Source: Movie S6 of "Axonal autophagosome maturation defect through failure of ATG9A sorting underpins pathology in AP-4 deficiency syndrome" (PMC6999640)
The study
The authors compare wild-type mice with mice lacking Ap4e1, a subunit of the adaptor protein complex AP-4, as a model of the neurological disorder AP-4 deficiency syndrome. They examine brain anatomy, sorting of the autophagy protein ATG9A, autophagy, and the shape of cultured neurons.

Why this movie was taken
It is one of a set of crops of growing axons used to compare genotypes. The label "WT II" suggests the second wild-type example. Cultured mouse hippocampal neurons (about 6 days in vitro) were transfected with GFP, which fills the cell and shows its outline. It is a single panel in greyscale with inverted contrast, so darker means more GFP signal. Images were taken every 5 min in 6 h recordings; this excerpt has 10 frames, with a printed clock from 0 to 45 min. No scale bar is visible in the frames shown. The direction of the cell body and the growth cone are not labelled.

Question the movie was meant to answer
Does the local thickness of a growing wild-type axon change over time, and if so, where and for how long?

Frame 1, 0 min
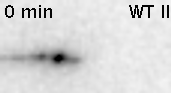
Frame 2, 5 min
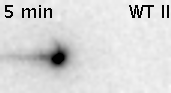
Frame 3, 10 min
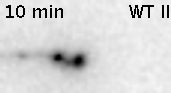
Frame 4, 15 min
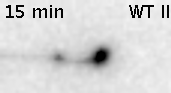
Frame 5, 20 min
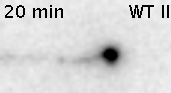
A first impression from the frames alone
A swelling stays at one site, is engulfed by a retraction bulb, reappears when the cone leaves, then empties in place. Seen: the 0 min swelling, the 5 min bulb and the rear varicosity at 10 min occupy nearly the same site. The varicosity then shrinks and is almost gone by 20 min without travelling with the cone; its last trace shifts only slightly forward and sideways. Inference: a substrate adhesion or a stalled organelle cluster holds cytoplasm there until it is released or drained. This wild-type clearance is the behaviour to compare with axons lacking AP-4. 5 min sampling and a single axon limit the duration to roughly 10 min.

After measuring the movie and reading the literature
Growth cone leaves behind a short-lived bead
The tip of one growing normal mouse axon leaves a small blob where its body had just been, and the blob fades in place within about ten minutes, as the paper already shows; the first reader's earlier 'swelling' at that spot was most likely the body of the tip itself.

What cannot be tested comes first: a GFP fill clipped in display and sampled every 5 min cannot show adhesion, organelles, mass balance, or what happened between frames.

The first reader saw a swelling behind the axon tip at 0 min, a bulb there at 5 min and a spot left at 10 min, and read them as one fixed swelling swallowed and released. The positions are right: 56-58 px from 0 to 15 min. The spot fades from a clipped ~224 to 118, 48 and 33 while the cone moves from 78 to 120 px. That is one event.

The history is probably wrong. S6 is an exact crop of Movie S3, frames 21-30, so the frames before it exist. The leading mass moves from 335 to 422 px over frames 13-20 and reaches 433 px, the site, at S6 time zero. The site was dark at frames 18-19. The 0-min swelling is therefore most likely the cone's own body, with a thin process ahead of it. At 5 min the process has pulled back about 9 px and the body has not moved; at 10 min it splits. Against this, a second bead sits behind the body at 0 min (417 px), so identity across 5 min is inferred, not proven. Also, later in S3, a retracting tip does merge with beads.

In 5 of 5 deposits examined, on two axons, the cone body had been at the site just before; these were chosen because they begin at a cone. All 3 wild-type ones faded within about 15 min and the 2 knockout ones outlasted their excerpts. But S5 and S6 are the same wild-type axon and S7 and S8 the same knockout axon, so N is one per genotype. The contrast is not absolute: automatic tracking followed none of 26 wild-type spots beyond 2 frames and 9 of 36 knockout spots for 9-52 frames, yet 27 of 36 knockout spots were also short, and Figure 6a marks knockout swellings that disassemble.

A pause as the cause of deposition is not established. Four of five deposits followed a near-stationary body, S5 did not, and speed did not correlate significantly with residual signal in any group.

The paper already reports the substance: Figure 6b, WT, is this sequence from the 5-min frame on, and the text describes transient wild-type and persistent knockout swellings arising at the growth cone. Among other papers read, the nearest describe AP-4 swellings without formation at a cone or cone retraction without a remnant.

Verdict: a real fading remnant, a doubtful origin story, already in the source paper.

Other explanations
1. Pre-existing varicosity engulfed by a retraction bulb (first reader). For: same x at 0, 5, 10 min. Against: site dark two frames earlier (17, 38) and lit as the leading mass comes; core unmoved during the 'retraction'. A small object hidden under the cone is not excluded. ~0.05.
2. A new swelling formed between frames 20 and 21 just ahead of the old core (the 417 bead being the old core). For: two peaks at 0 min. Against: 433 continues the 10-12 px per frame advance. ~0.13. Still leaves no engulfment of a long-standing object.
3. Adhesion or stalled organelles hold the remnant (compatible with the best explanation; concerns cause). No marker, untested; paper's CLEM found expanded WT distal regions largely devoid of ER. ~0.25.
4. Remnant is pulled into the cone. For: trace at 20 min is 3 px forward and 3 px sideways. Against: it stays at 58 while the cone goes 78 to 100. ~0.1 (concerns the fading).
5. Focus, drift or bleaching. Against: cone stays clipped while the remnant fades; KO deposits persist. A local focus change is not measured. ~0.03.

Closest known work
PMC6999640 (source, opened): same event and movie, same conclusion on transience and in-place disassembly. Left as new: only the identity of the 0-min swelling and the one-axon provenance of the crops.
PMC5940238 (opened in passages): AP-4 epsilon KO axonal swellings in tissue and by phase contrast in culture; no formation at a growth cone in the passages read.
PMC5741660 (opened in passages): actin waves cause transient growth-cone retraction of 15-20 um; no deposited remnant in the passages read; here only the leading process pulls back.
PMC4870373 (opened in passages): protrusion, engorgement, consolidation cycle of neurite growth, the general frame.
PMC3705140 (not opened): two modes of growth-cone collapse.
Older work on remnants at pause sites is a memory lead, not found by the searches.

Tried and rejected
Core speed versus residual signal: not significant in WT early, WT late or KO at +0, +1, +2 or +4 frames. Pause as a requirement for deposition: S5 goes against it. Clean WT/KO contrast: 27 of 36 KO tracked spots are also short. Mass balance: rejected, display clipped. First template match gave no output; redone and registered exactly. Cone tracker unreliable in S3 retraction, frames 36-50, excluded for WT; that phase shows several beads merging as the tip withdraws, so a retracting tip can take in beads in this axon, which keeps rival 1 possible in principle. Micrometre scale not used. Nine searches found no growth-cone remnant at a pause site.

